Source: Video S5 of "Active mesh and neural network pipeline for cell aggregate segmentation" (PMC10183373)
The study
The authors build a pipeline combining a neural network with deformable surface meshes to segment and track cells in 3D, and apply it mainly to cultured mouse mammary gland organoids.

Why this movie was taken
It is one of six organoids from healthy mouse mammary gland, grown in Matrigel and imaged live by dual-view oblique plane (light-sheet) microscopy; no treatment is compared. Nuclei were labelled with the DNA dye SiR-DNA and membranes with tdTomato. The frames show not raw fluorescence but a single 3D view of the computed meshes: solid volumes are nuclei, wireframes are cell membranes. Nuclear meshes were manually corrected and tracked; membrane meshes were fitted automatically and not corrected. The paper does not explain the colours. Displacement of the organoid's centroid has been removed; any rotation has not. Imaging was every 11 min for about 24 h; the file has 133 frames, presumably one per time point. No clock or scale bar; the paper gives a nuclear diameter of about 8 µm.

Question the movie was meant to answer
How do the number, positions and shapes of the segmented cells and nuclei in this organoid behave over the imaging period?

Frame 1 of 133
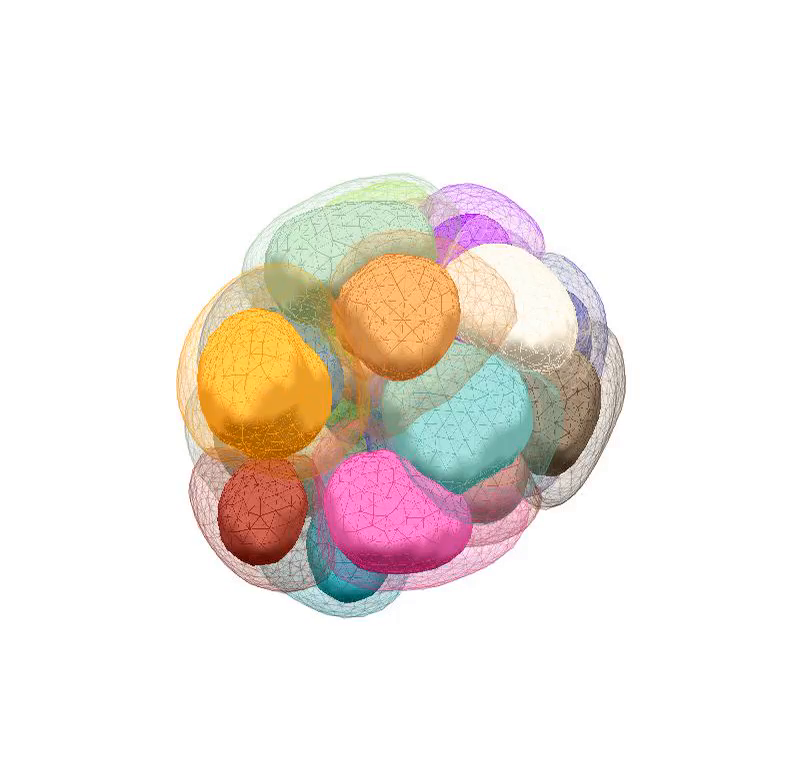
This is a young mammary organoid, a small ball of epithelial cells that adhere to one another and are surrounded by Matrigel, which supplies laminin-rich basement-membrane signals. In such cultures, integrins read the matrix and cadherin junctions hold neighbours together. Cells can divide, exchange places, crawl collectively so that the whole ball rotates, and sometimes polarise around a lumen. The movie follows nuclear number, position and shape over about a day to show which of these occur; with centroid drift removed, any remaining collective motion should be rotation or rearrangement.

At the start the organoid is compact, roughly four nuclear diameters across, or about 30 µm if nuclei are near 8 µm. A dozen or so nuclei can be made out, with others partly hidden behind. The nuclei are mostly smooth and rounded, as expected in interphase, and none visible forms a thin metaphase-like plate. Several are elongated or flattened on one side, probably pressed by crowded neighbours. Their differing sizes may reflect cell-cycle stage, though depth also contributes. The cell outlines bulge gently at the outer surface, and their overlaps inside may be fitting errors, since the membranes were uncorrected. A lumen cannot be judged, because these meshes show only cells and nuclei.

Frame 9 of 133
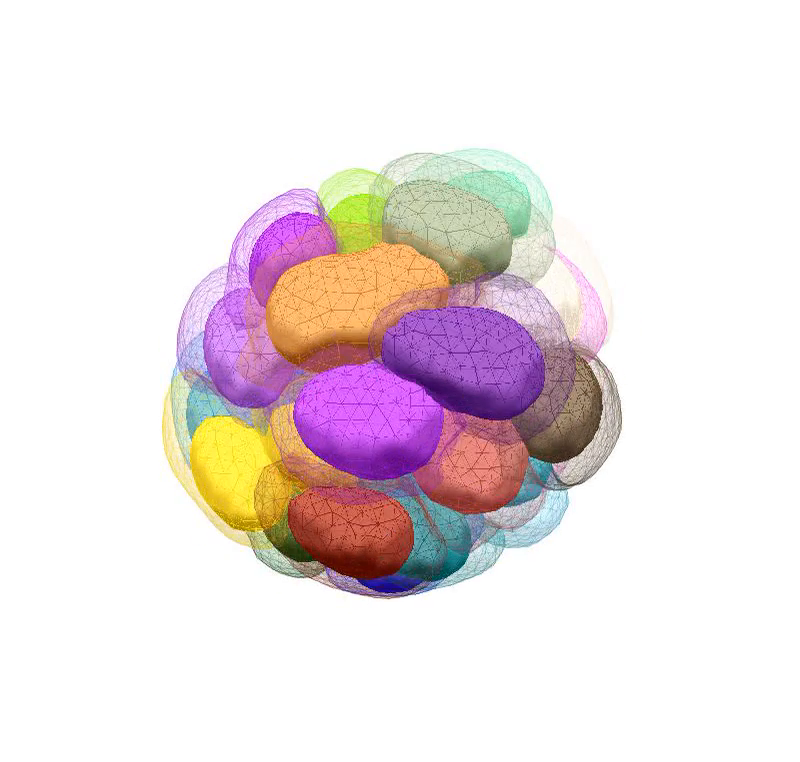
The organoid is probably adding cells by division while its cells slide past one another, all within about 90 minutes. The clearest case is near one end of the ball: a large nucleus lengthens, then is replaced one time point later by two smaller nuclei lying side by side with new track identities. A very large, notched nucleus on the near face is likewise succeeded by two smaller ones. About an hour in, a pale nucleus at the margin also gives way to two with new identities, though it is partly hidden. A further replacement just after the start may be another division, though a tracking break could mimic it. Successor nuclei then enlarge or flatten, consistent with chromatin decondensing and re-entry into interphase. The biggest nuclei in the first frame were therefore probably in late G2.

Two of the new near-face nuclei swap sides, covering an older neighbour, while a nucleus at the far flank barely shifts. That is neighbour exchange, not rigid rotation, and probably needs cadherin junctions to remodel. More nuclei are now visible, yet the organoid is barely larger, as expected when division outpaces growth.

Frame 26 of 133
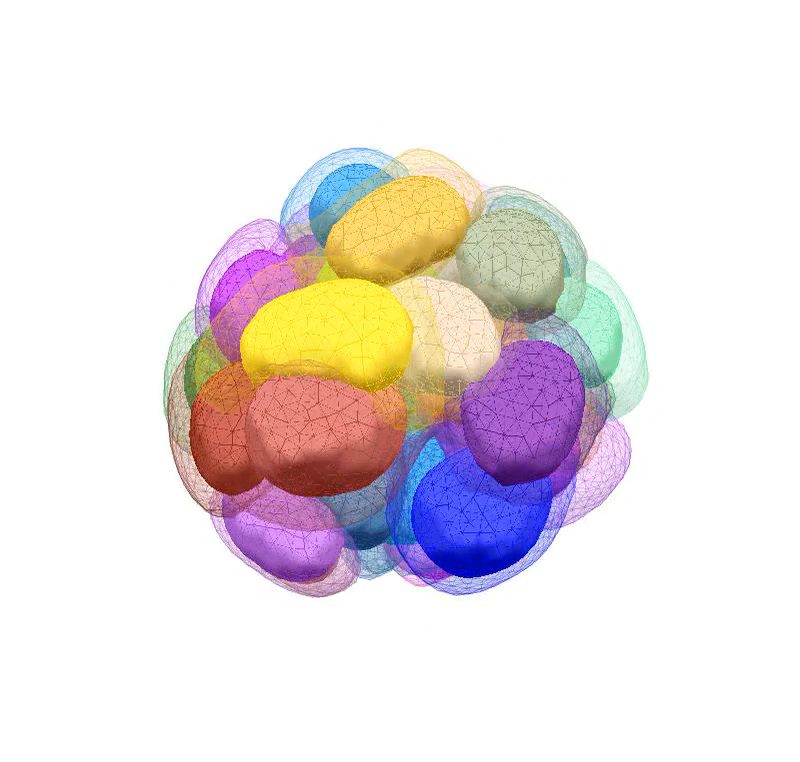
The organoid's cells are now mainly trading places, over about three hours, without an unambiguous division. Several nuclei that began at one margin travel across the near face, and one continues round the flank and out of view, while a large nucleus ahead of them stays nearly in place for much of the interval. Early on the flow runs inward from that margin. Later some nuclei turn back, and others appear over the opposite edge. Rigid spinning cannot produce such unequal paths, so this supports neighbour exchange, perhaps with some collective turning. Actomyosin-driven crawling and continual cadherin-junction turnover are the probable causes, though neither is labelled.

One nucleus stretches along the margin, then rounds up within about half an hour without splitting, suggesting passing compression by neighbours, although a change in viewing angle could contribute. The ball briefly broadens, then becomes rounder again with little net growth, so its cells remain cohesive despite rearranging. Nuclei that disappear may simply be hidden; death cannot be inferred.

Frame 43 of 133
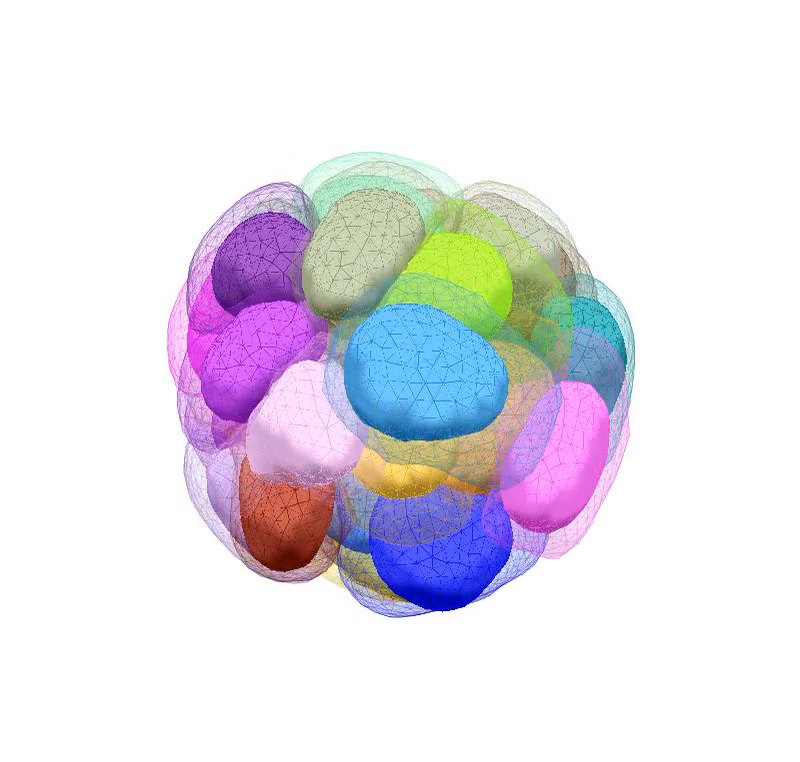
The cells are now exchanging places in depth as well as sideways, over about three hours. A nucleus that starts at the margin crosses to the centre of the near face, most quickly about two hours in, then settles there. A neighbour that preceded it is progressively covered, as are two nuclei that had been prominent on this face, while a mostly buried nucleus emerges nearby. Rigid rotation would carry surface cells over the edge rather than beneath others at the centre, so this points to intercalation between layers. Some turning may be superimposed, since several nuclei shift together around the upper side, while one at the lower flank stays nearby.

The outer cells therefore do not yet behave as a fixed polarised layer. Cells probably squeeze past one another by actomyosin contraction while cadherin contacts are broken and remade. The settled nucleus looks larger, but proximity or orientation could explain that. No clear division is visible, and the ball stays compact with little net growth.

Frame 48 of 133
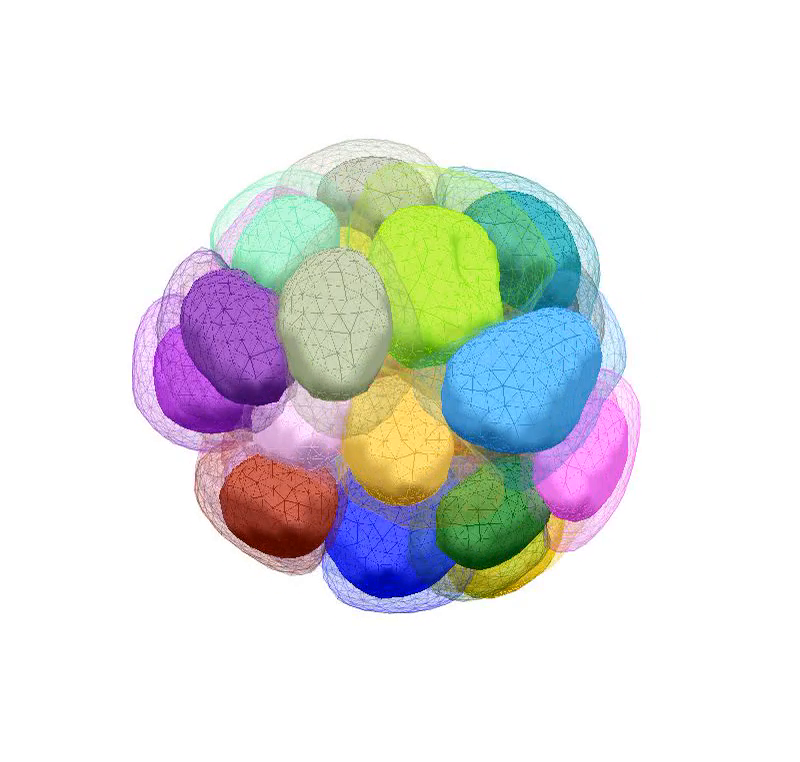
The organoid's cells keep changing neighbours, and over about 55 minutes the cell at the centre of the near face gives up its place. The earlier "settling" there was therefore only a pause. Its nucleus slides steadily toward the flank, exposing a previously buried nucleus that itself shifts little. Meanwhile, two neighbours move inward from the upper margin and partly cover others, so cells still exchange layers.

The upper nuclei stream around the edge in a common direction, suggesting local collective migration. The departing central cell moves against the drift of several neighbours, however, and a flank nucleus climbs and then returns, so whole-ball rotation alone cannot explain the paths. Cells probably pull on matrix and neighbours with actomyosin while cadherin contacts turn over.

The departing nucleus becomes more oblong, perhaps squeezed, though orientation could contribute. Nuclei newly visible at the lower flank come from behind; no division is evident. The ball broadens only slightly and stays cohesive.

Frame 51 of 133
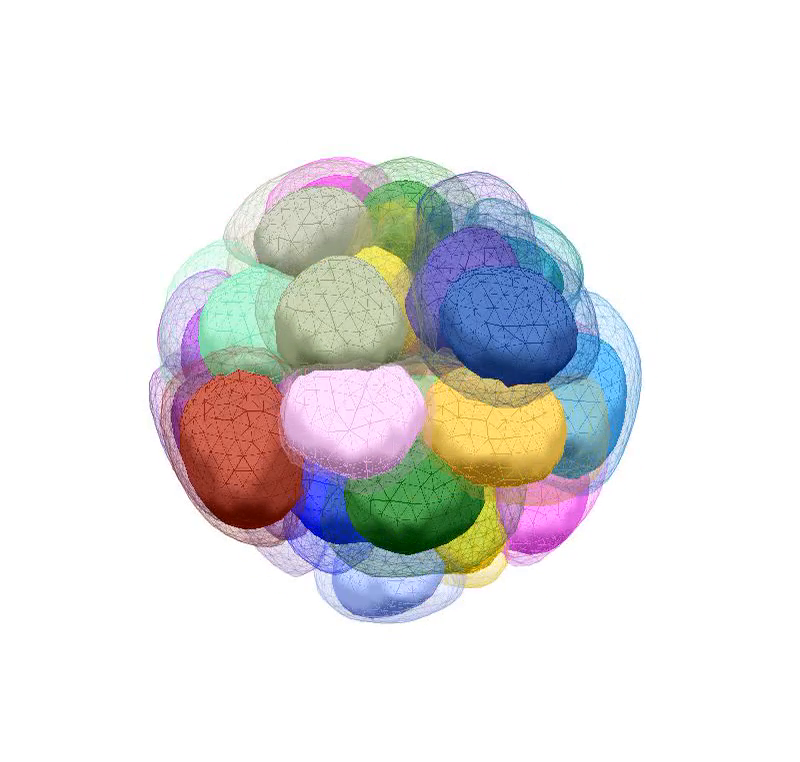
A cell on the upper near face has probably divided, the first convincing division since the early cluster, so proliferation continues alongside the rearrangement. Its large, grooved nucleus shortens and broadens, then within one 11-minute step gives way to two nuclei with new identities, one superficial and one deeper, which stay in contact. The pair is oriented obliquely in depth, so the division would add one cell inward and one outward rather than two within the surface. No condensed plate is resolved and the superficial nucleus is already large, so a tracking break exposing a hidden neighbour remains possible.

Around them, the cell that left the centre moves farther round the flank and becomes partly covered. One on the opposite flank also sinks from view, while a buried nucleus emerges between them. These diverging paths again indicate intercalation rather than rigid turning. The ball remains rounded and cohesive, so its junctions probably accommodate both division and neighbour exchange.

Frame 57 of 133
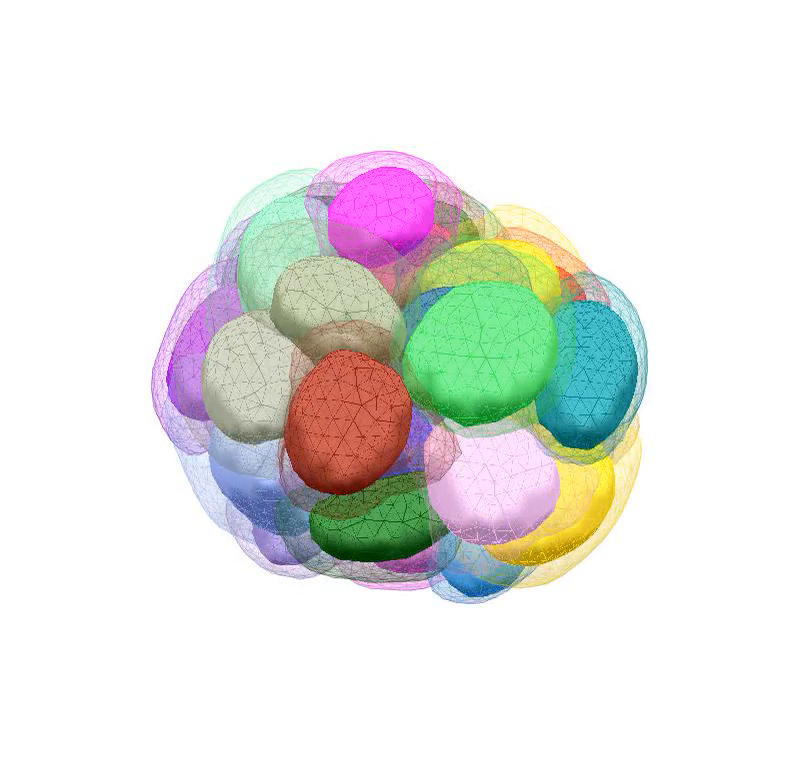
A buried cell pushes out to the near face in about half an hour, the clearest layer exchange so far. Its nucleus first shows deep between its neighbours, then comes forward, looks larger and covers the superficial nucleus of the presumed daughter pair. That daughter stays roughly in place while sinking from view, so its position just after division did not fix its layer.

The central cell pays a mechanical price: its nucleus, rounded at first, stretches obliquely and then bends around the emerging one, before rounding up again as it reaches the flank. This reversible bending suggests squeezing through a tight gap, with the lamina and chromatin probably springing back. A cell from the opposite flank then moves into the vacated centre within about 20 minutes.

These two cells share a direction, but a lower cell travels the opposite way, so turning alone does not suffice. Actomyosin and junction turnover probably drive the exchange. No division is clear, and the ball remains cohesive.

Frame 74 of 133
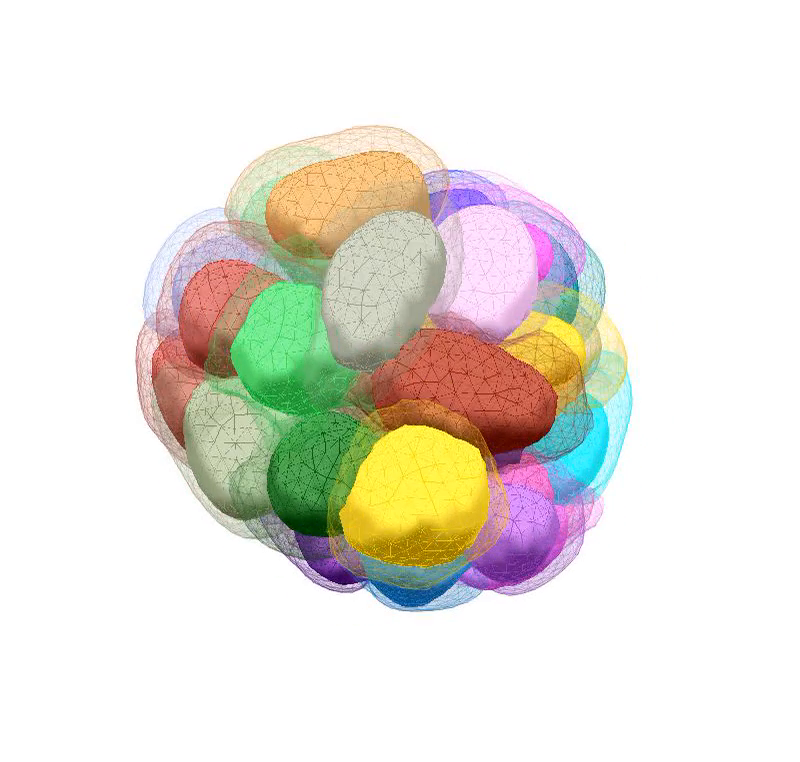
The organoid's cells keep exchanging layers over about three hours, now with a stronger turning component. A near-face cell moves across the centre and climbs over its neighbour. Within the first half hour, that neighbour's nucleus is squeezed into a narrow wedge and then largely covered, before reappearing rounded on the far side of the intruder. A nucleus on the opposite flank also becomes thin and irregular, then recovers within about 30 minutes. Such reversible deformation again suggests confinement by neighbours rather than mitosis.

In the later half, cells climb one flank while those on the other descend, consistent with collective turning. The lower cells do not follow: one stays near the lower margin while another comes inward and overlaps the central nucleus. The cell sheet therefore probably shears, with crawling on matrix coordinated through cadherin junctions only in part.

A large elongated nucleus appears at the upper surface near the end, from behind or beneath others. No division is clear, and the ball remains cohesive with little net growth.

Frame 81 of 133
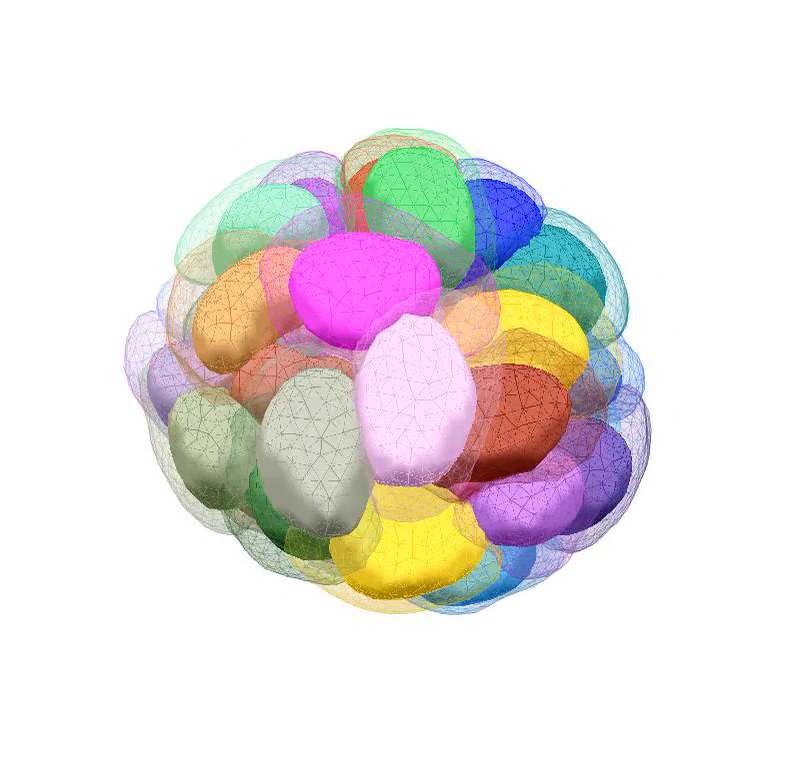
The organoid's upper cells are now flowing together over the near face, faster in the last half hour or so, while the lowest cells barely move. A cell enters over the upper edge, its predecessors descend across this face, and another slides down the flank. The common direction supports collective turning, but a rigid ball would have carried the lower cells along too, so the layers must shear where the two groups meet.

The cell at that meeting point yields. Its nucleus, stretched crosswise beneath the descending cells, is covered by two of them; a nucleus with the same identity then shows on the far side of the pair, so it probably slipped underneath against the flow. One of the covering nuclei narrows as the newcomer presses alongside, then widens again while advancing about a nuclear diameter in 20 minutes, consistent with brief squeezing. Coordinated actomyosin-driven crawling with yielding cadherin contacts probably explains this. No division is evident, and the ball stays cohesive.

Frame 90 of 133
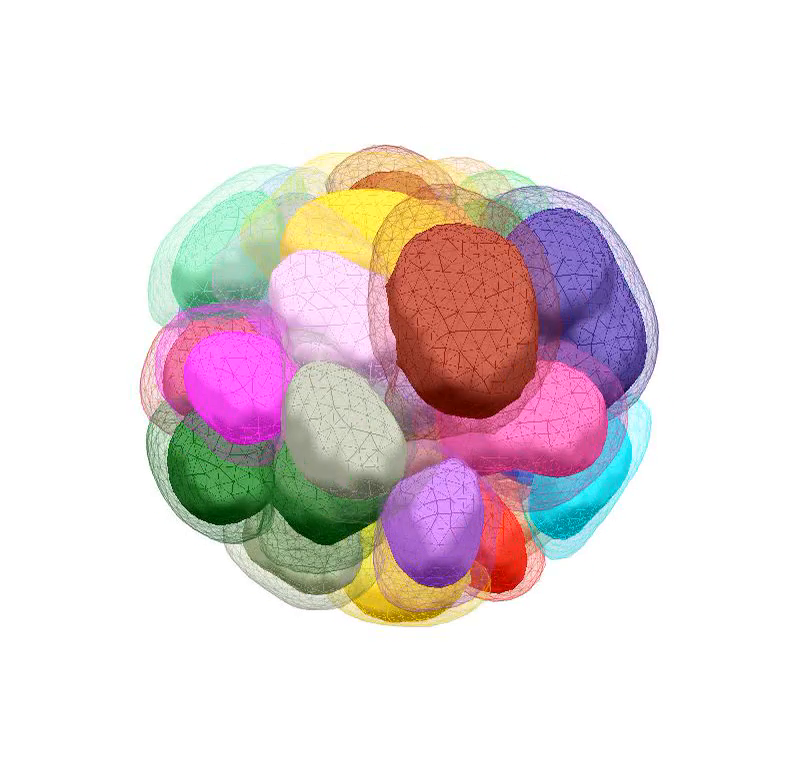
The organoid's downward stream over the near face swings sideways for about an hour, then largely reverses. At first most near-face cells drift together toward one flank, while others emerge from the trailing flank. In the last half hour they move back and upward with a swirl: cells on one flank climb, those at the top drift across, and those on the opposite flank descend a little. Such broad shifts suggest that much of the ball turns together and changes its axis. The lowest cells again lag, so the turning still shears against them. The earlier flow was therefore transient, as might be expected if crawling direction is repeatedly renegotiated through cadherin contacts.

A cell half covered at the trailing flank emerges in front within about 20 minutes, wedging its neighbour's nucleus into a narrow strip that widens again afterward. The intruder advances slowly, then climbs nearly a nuclear diameter in the last half hour, uncovering a nucleus that stretches sideways. Its own nucleus looks larger, perhaps from growth toward G2 or simply proximity.

A large flank nucleus looks lobed, then single, then notched, so it may be one nucleus or two overlapping; no division can be claimed.

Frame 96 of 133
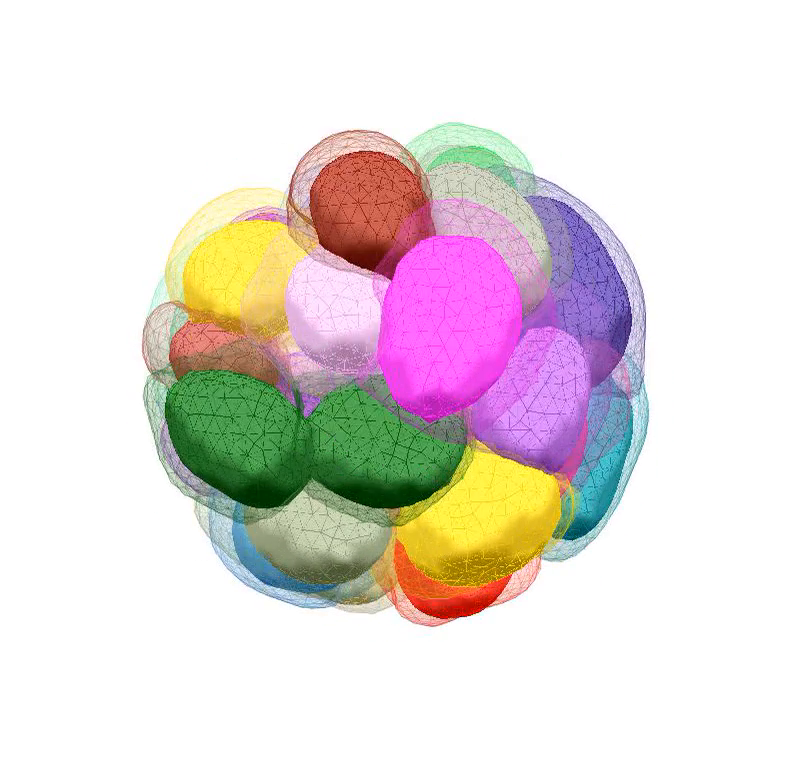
The swirl persists for about an hour and now draws in some lower cells. Two cells cross the near face in succession toward the upper flank, those at the top drift the opposite way, and another descends the far flank. A nucleus near the middle of this circulation barely moves, as at a pivot. At the bottom, one cell moves inward while its neighbour goes the other way beneath it, and an adjacent pair advances only modestly, so the turning still includes shear.

The leading cell's nucleus bends into a bean as it passes its larger neighbour, then becomes oval again within about 20 minutes, suggesting a tight squeeze. Its follower crosses fastest midway and finally covers it. Crawling along similar routes is probably coordinated through cadherin contacts and actomyosin.

The earlier large intruder shrinks as it recedes to the upper margin, so its enlargement was probably mostly proximity, not G2 growth. The ambiguous lobed nucleus now mostly looks single. No division is clear, and the ball becomes rounder without obvious growth.

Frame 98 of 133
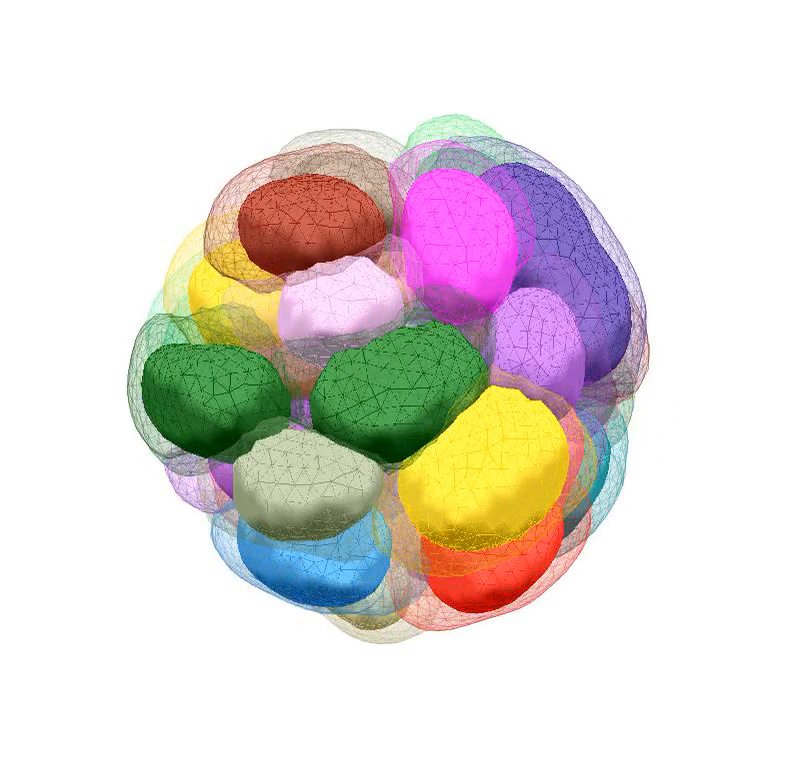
Over about 20 minutes the swirl gives way to a broader upward flow across the near face, and this time the lower cells take part. The lower and central nuclei climb together by roughly a third to half a nuclear diameter, while others come into fuller view beneath them and one at the top sinks toward the far side. This is what turning of most of the ball about a sideways axis would produce, so the lag of the lowest cells noted earlier was not permanent.

The turning is still not rigid. A large, superficial cell climbs faster than its neighbours and uncovers the nucleus it had overlapped, while the cell beside it barely moves. That slower cell's nucleus first looks rounder, then flattens as the nucleus below advances, probably from crowding. At the top, another cell moves sideways and its nucleus lengthens along its path. Cells probably align their crawling through cadherin contacts, but only loosely. No division is evident.

